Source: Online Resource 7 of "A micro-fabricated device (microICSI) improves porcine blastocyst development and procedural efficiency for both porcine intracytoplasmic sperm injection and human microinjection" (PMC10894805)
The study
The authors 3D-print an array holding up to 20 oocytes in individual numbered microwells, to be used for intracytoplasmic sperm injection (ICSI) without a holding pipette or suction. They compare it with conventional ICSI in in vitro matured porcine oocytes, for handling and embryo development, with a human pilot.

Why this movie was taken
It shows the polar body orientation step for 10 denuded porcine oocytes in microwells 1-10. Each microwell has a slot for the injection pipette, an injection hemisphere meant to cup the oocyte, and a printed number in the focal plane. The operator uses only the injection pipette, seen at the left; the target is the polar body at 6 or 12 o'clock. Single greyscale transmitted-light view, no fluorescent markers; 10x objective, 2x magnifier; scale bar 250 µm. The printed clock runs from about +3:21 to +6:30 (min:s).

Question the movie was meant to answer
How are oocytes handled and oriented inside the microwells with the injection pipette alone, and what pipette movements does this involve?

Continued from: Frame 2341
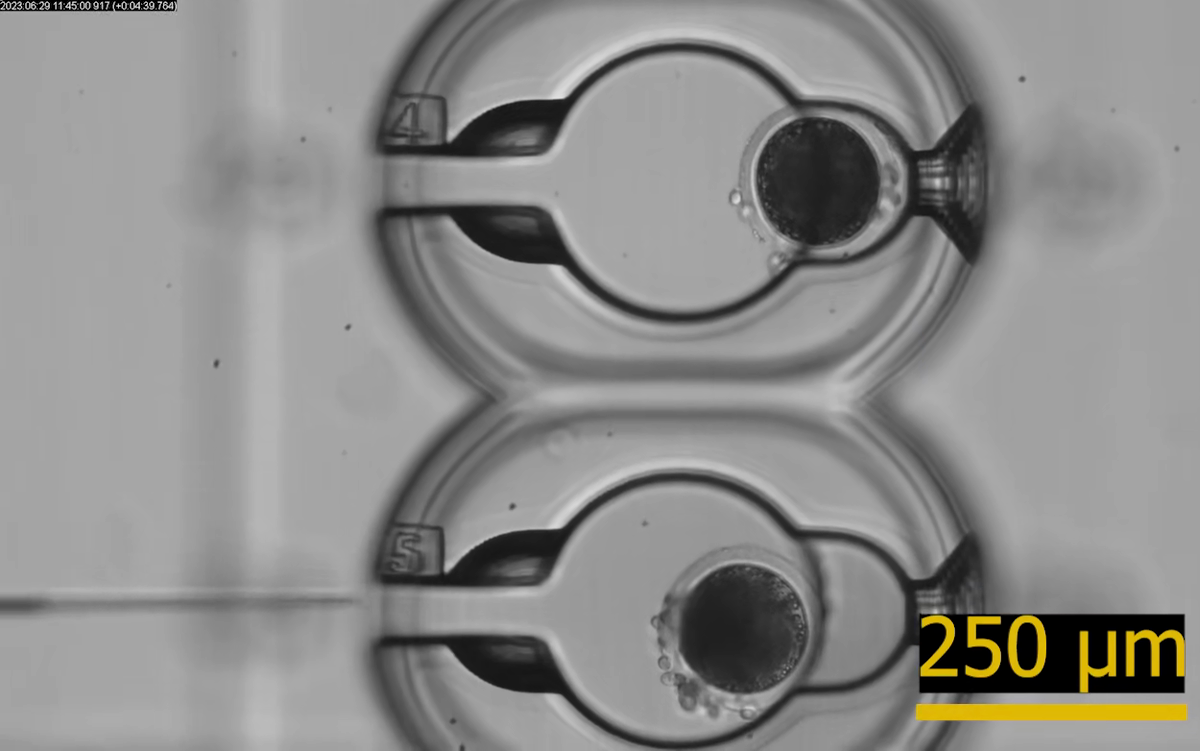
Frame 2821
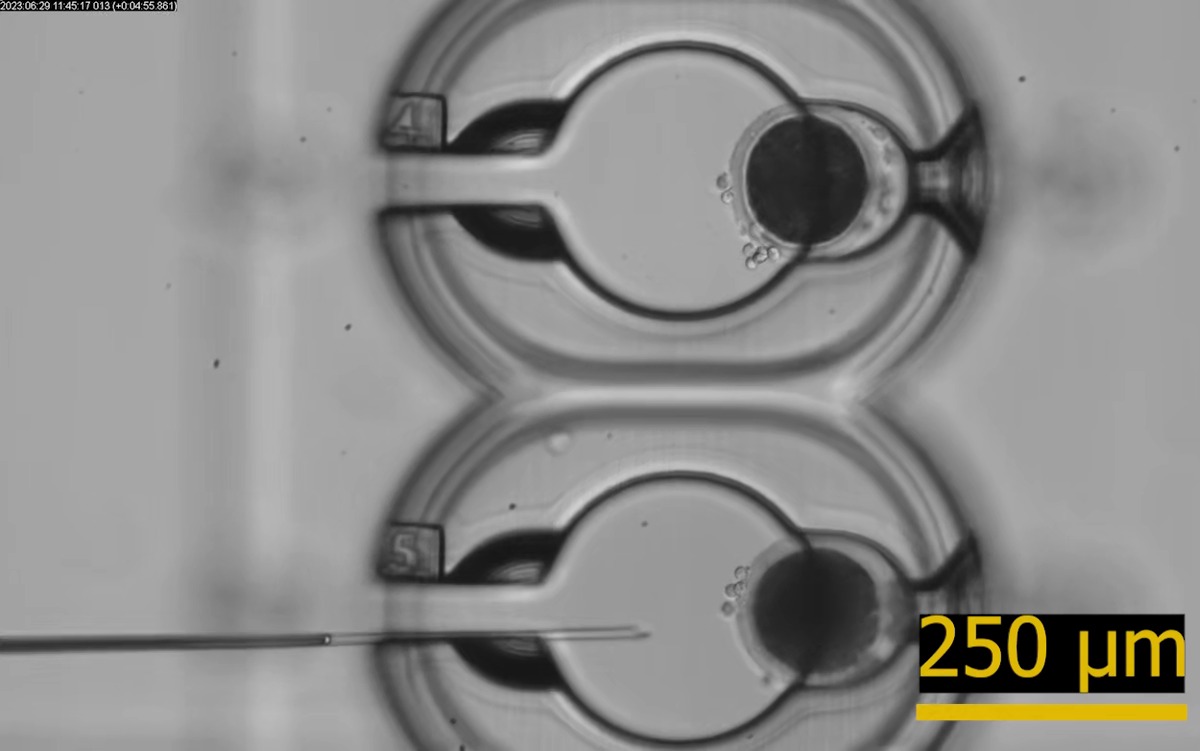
Oocyte 5 is turned first and seated only at the end. The initial contacts, close to the oocyte's equator, drive it about 25 µm to the mouth of the hemisphere. It then turns with little travel for about 10 s. The slot-facing cumulus patch drops toward 6-7:30 o'clock and vanishes by 4:45, and granular cumulus appears on the hemisphere side from 4:47, more obviously by 4:53. If this is the same patch, the oocyte has rolled about half a turn out of plane, not clockwise in plane as I predicted. Refocusing or detachment could explain part of the change.

The last push, on the zona slightly above centre, sends it about 40 µm into the cup within about 1 s. Slot-side cells climb from about 9 to 9:30-10, a small clockwise roll. A bright body near 6 o'clock at 4:45 lies outside the zona, so it is a cumulus cell rather than the polar body, which I cannot identify now. The ooplasm stays round.

Oocyte 4 slips about 10 µm toward its slot between 4:42 and 4:45 while oocyte 5 is being turned, then holds. That repeats oocyte 3's slip on a smaller scale, probably through handling flow or vibration.

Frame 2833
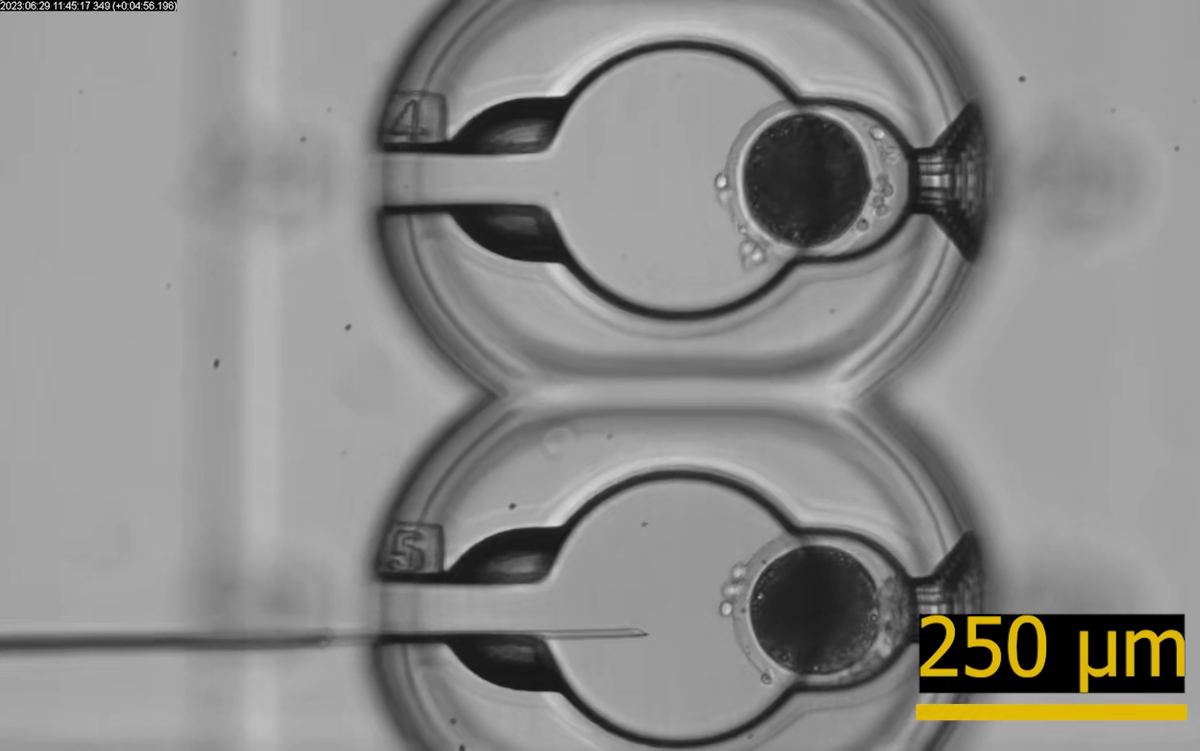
Neither oocyte visibly turns in this third of a second. The operator refocuses, probably to check oocyte 5's orientation after its push, and the pipette stays clear of the zona. Oocyte 5 keeps its place in the cup, and its slot-side cumulus cells stay at about 9-10 o'clock.

The new plane gives a sharper outline of both ooplasms, with fine granularity at their margins, probably from lipid droplets, so it lies nearer their equators. The small bodies beside oocyte 4 at about 2-4 o'clock now resolve into several similar round cells, each a little over 10 µm across. They overlap the zona's width and are probably stuck to its surface somewhat above or below this plane. Their number and likeness to each other favour residual cumulus cells over the polar body fragments I had considered. They therefore no longer suggest that oocyte 4 missed its target.

In oocyte 5, granular cumulus still covers the hemisphere side, and a small body is clearer near 7-8 o'clock at the outer zona, more likely a cumulus cell. I see no distinct polar body at 6 or 12 o'clock.

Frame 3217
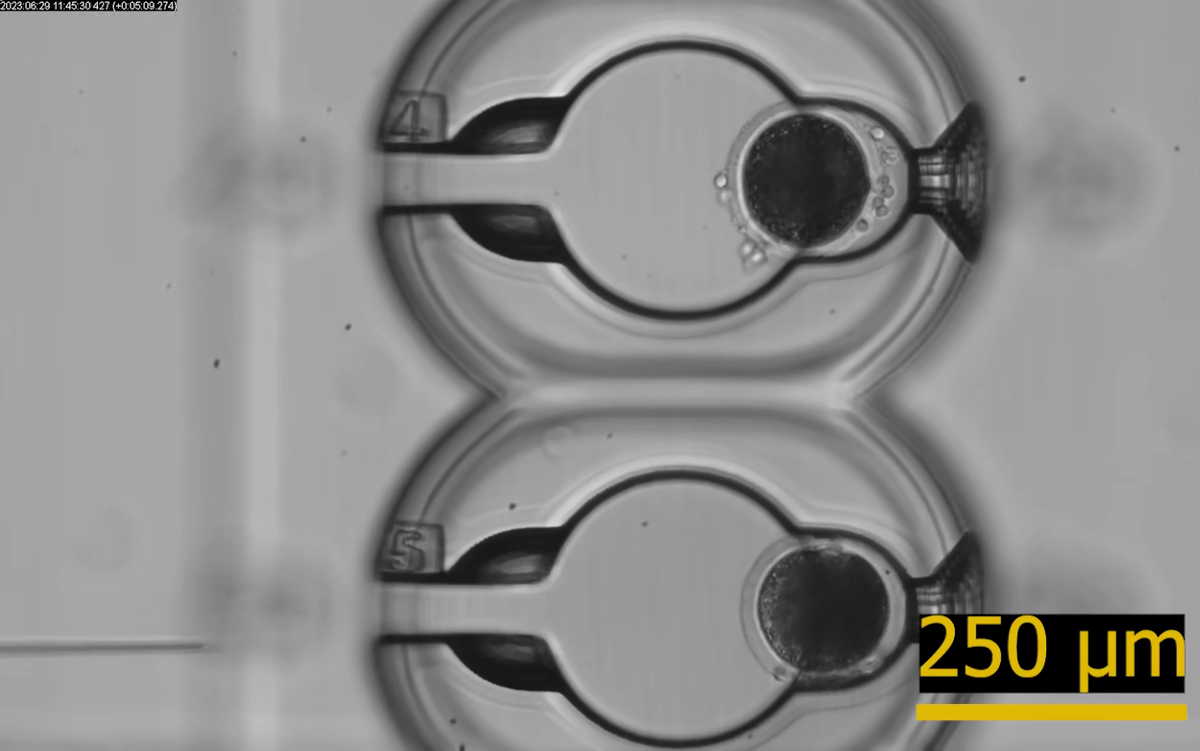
Oocyte 5 now rolls about a quarter turn clockwise within the cup while moving only about 10 µm deeper, so cup contact limits travel but still lets the cell pivot. The pipette meets the zona some 30 µm above centre at about 5:02, giving the push turning leverage. By 5:05 the slot-side cumulus cells have climbed to about 10-10:30 and the hemisphere-side patch has dropped toward 4-5. At about 5:05-5:06 the tip presses high again, reaching past the zona to the edge of the ooplasm, and a faster turn follows. A last high contact at about 5:08 completes it.

A small oval body comes into focus between zona and ooplasm at about 10:30, with the ooplasm slightly flattened beneath it. It moves with the cumulus to about 11:30 and then to just past 12 o'clock, where it stays once the pipette has gone. Its place inside the zona and its matched movement make it a probable polar body, now at the target; displaced cumulus overlying the gap cannot be fully excluded. Other granular material, at 5-6 o'clock, is the hemisphere-side cumulus carried round.

The ooplasm stays otherwise round and the cell holds as the pipette leaves the well, suggesting this orientation is accepted. Oocyte 4 does not slip this time, so pushing a neighbour does not always disturb a seated cell.

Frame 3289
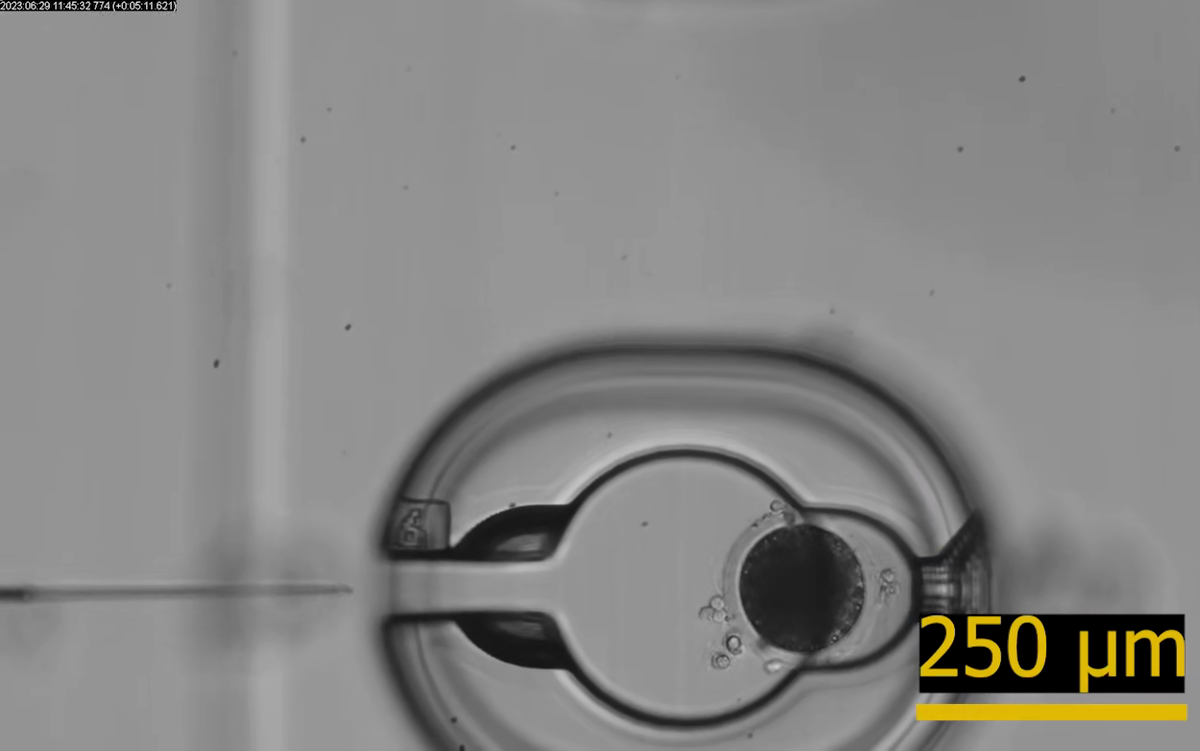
Oocyte 5 keeps its new orientation as the stage carries it away. While it remains in view, for about 400 µm of travel, neither its place in the cup nor the bodies near 12 and 5-7 o'clock shift. Like oocyte 4 during the earlier move, it withstands flow and inertia without suction, which adds to the case that stage travel alone rarely unseats a cell. Its probable polar body therefore stays near 12 o'clock.

Oocyte 6, past a wider gap in the array, has a round ooplasm and rests untouched at the mouth of the hemisphere, some 30 µm short of the far wall. Cumulus cells cluster on its zona at about 7-9 and 11-12 o'clock, with a few on the cup side at 3. A smooth, bright oval near 6:30 is a possible polar body, but it sits at the outer zona, so a cumulus cell is more likely. The pipette halts outside the slot, level with the oocyte's centre; a push from there would probably seat it with little roll.

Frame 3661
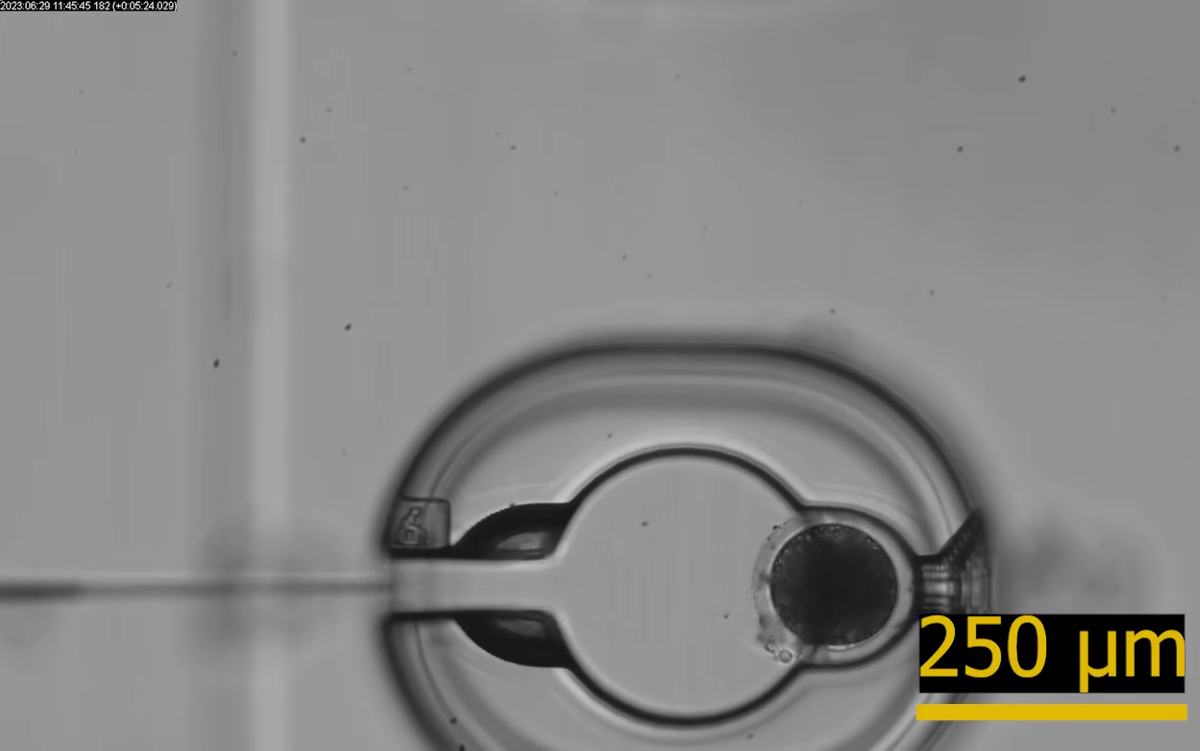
Oocyte 6 seats early and is then turned inside the cup until a probable polar body lies at 6 o'clock. First pushes near the equator carry it about 25 µm into the hemisphere while its cumulus cells keep their arrangement, so it mostly slides, as I predicted. From about 5:15 the slot-side cluster blurs and thins, and cumulus cells appear at about 2 o'clock on the cup side. No common in-plane roll fits these changes; turning out of plane does better, although refocusing or detachment could contribute.

By 5:19 that turn brings a thin, granular lens into focus between zona and ooplasm at about 4 o'clock, with the ooplasm flattened against it. It is inside the zona, unlike the bright oval at 6:30, so it is probably the first polar body. Pushes alternating above and slightly below centre then roll the cell clockwise and move it a little deeper, for a total near 30 µm: the lens passes 5 o'clock by 5:21 and reaches 6 by 5:23. A roll of about 60° within the cup thus completes the orientation.

Granular cumulus meanwhile reappears on the slot side at about 7-8 o'clock. After the pipette withdraws to the slot mouth, the oocyte barely recoils, the ooplasm is round again apart from the flat at 6 o'clock, and the lens stays there.

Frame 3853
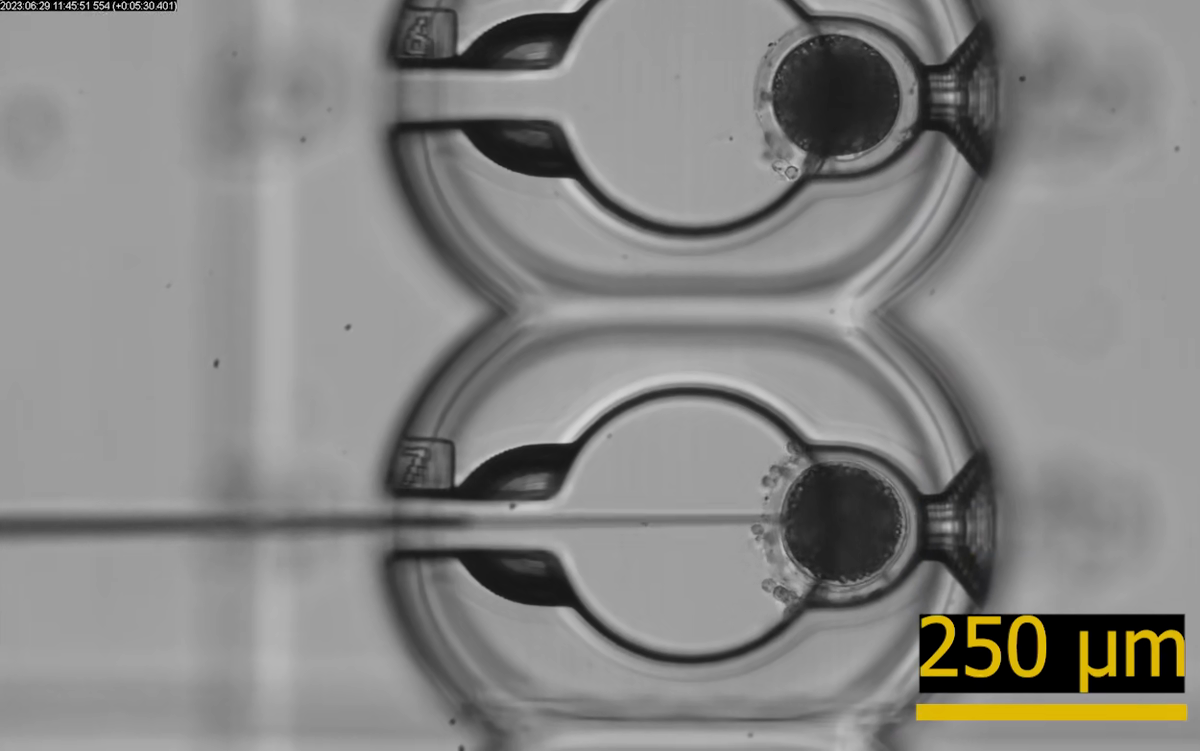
Oocyte 7 slides into its hemisphere with little roll. It starts at the mouth, its zona ringed by residual cumulus cells from about 10:30 round to 6 o'clock. At 5:27 the pipette reaches the slot-facing side slightly above centre, but meets a protruding pair of cumulus cells and moves the oocyte only about 5 µm; soft cells there could cushion the push. The next pushes leave it about 20 µm farther in by 5:29, after a small recoil as the tip backs off, and another presses it some 35-40 µm deeper by 5:30.

Lower cumulus cells shift from about 6:30 toward 7:30 and upper ones by less, indicating a clockwise roll of perhaps 15-25°. Squeezing of cells against the cup's lip could exaggerate this. The defocused tip now overlaps the zona, probably above or below it, while the ooplasm stays round. The oocyte is still under the push, so this depth may not last. Cumulus remnants still hide any polar body.

Oocyte 6 withstands a stage move of about 450 µm and its neighbour's pushes without slipping or turning.

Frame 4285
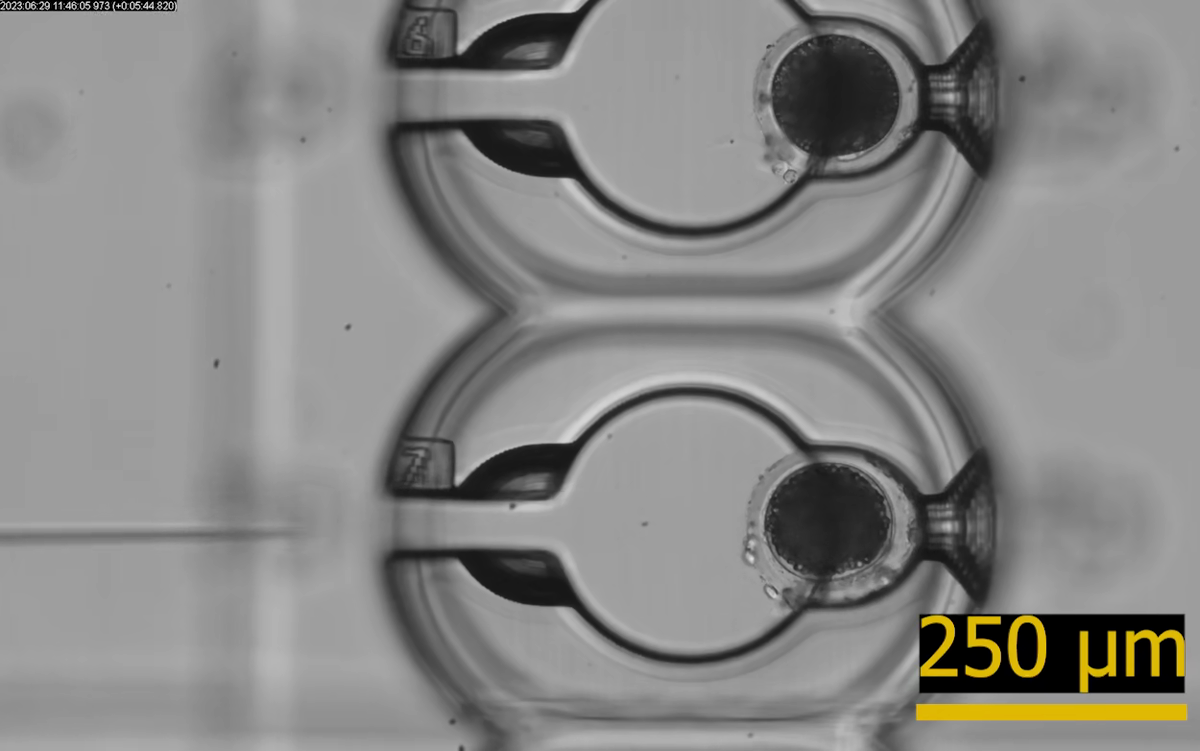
Oocyte 7 is now rolled inside the cup, first mostly out of the viewing plane. It springs back about 13 µm within a third of a second of the pipette's release, so its deepest position was held only by the push. At about 5:33 the pipette contacts the slot-facing zona some 25-30 µm above centre. By 5:38 the slot side looks almost bare, while granular cumulus has appeared on the hemisphere side. An out-of-plane turn explains that exchange better than detachment, although refocusing probably contributes.

Cumulus then appears near 7 o'clock and, after another push above centre by 5:42, a pair stands at about 8:30. If these are the same cells, the oocyte finishes with a clockwise roll of some 30-40°.

Through all this turning the oocyte drifts only a few micrometres farther toward the slot, and its ooplasm stays nearly round. Elastic rebound of the squeezed zona and cumulus best explains the quick recoil, so the seat allows rotation without fixing depth exactly. Oocyte 6 stays still throughout.

The pipette has left well 7, suggesting the operator accepts the orientation, but I cannot distinguish a polar body from cumulus cells.

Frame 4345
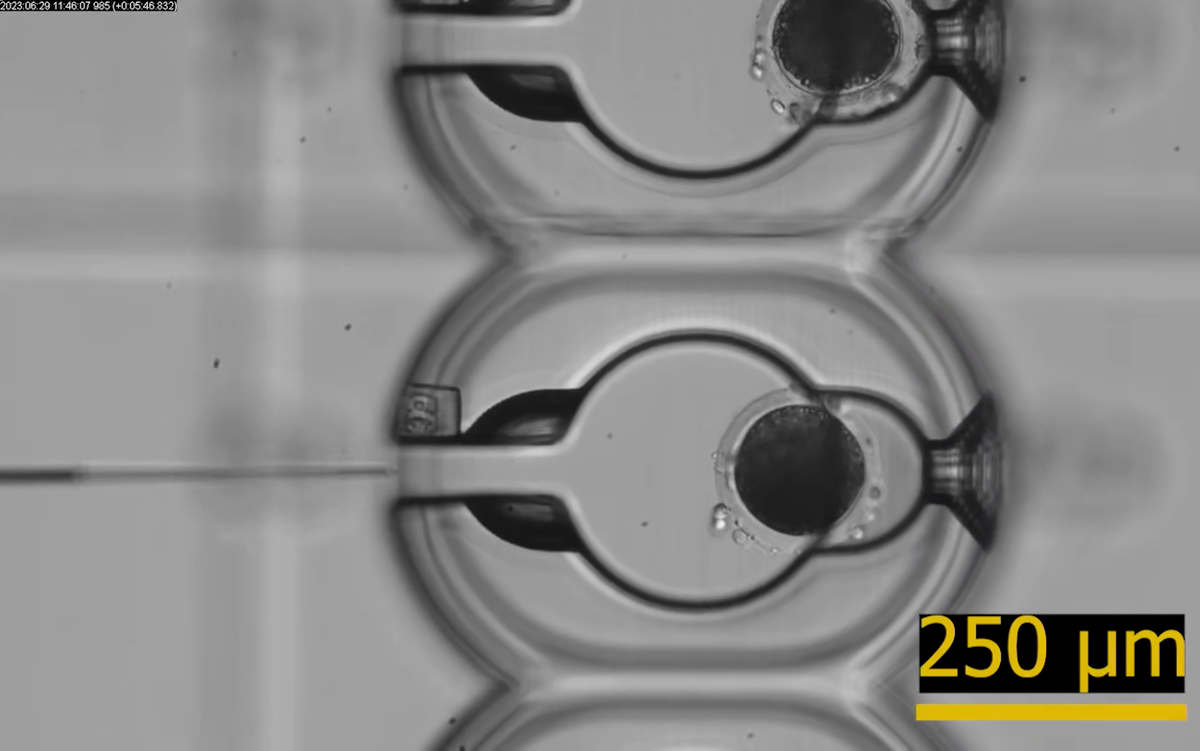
Oocyte 7 keeps its depth and orientation while the stage carries it about 450 µm in roughly 2 s: its slot-side cumulus pair stays near 8:30 and the bare-looking upper zona does not turn. Oocyte 8, not yet seated, also holds its place in the chamber as it travels into view. Stage movement is therefore not displacing even an uncupped oocyte here, probably because its weight rests on the well floor and the walls shelter it from flow. That strengthens the case that pushing and handling, more than stage travel, caused the earlier slips.

Oocyte 8 lies at the hemisphere's mouth, some 35 µm short of the far wall, with round ooplasm. Cumulus remnants cling at about 7-8 o'clock. Small round bodies, roughly 10 µm across, sit cup-side at 3:30-5; one could be the polar body, though cumulus cells are at least as likely.

The pipette reaches the slot mouth level with the cell's centre, so a straight push should mainly seat it; turning would need off-centre contact.

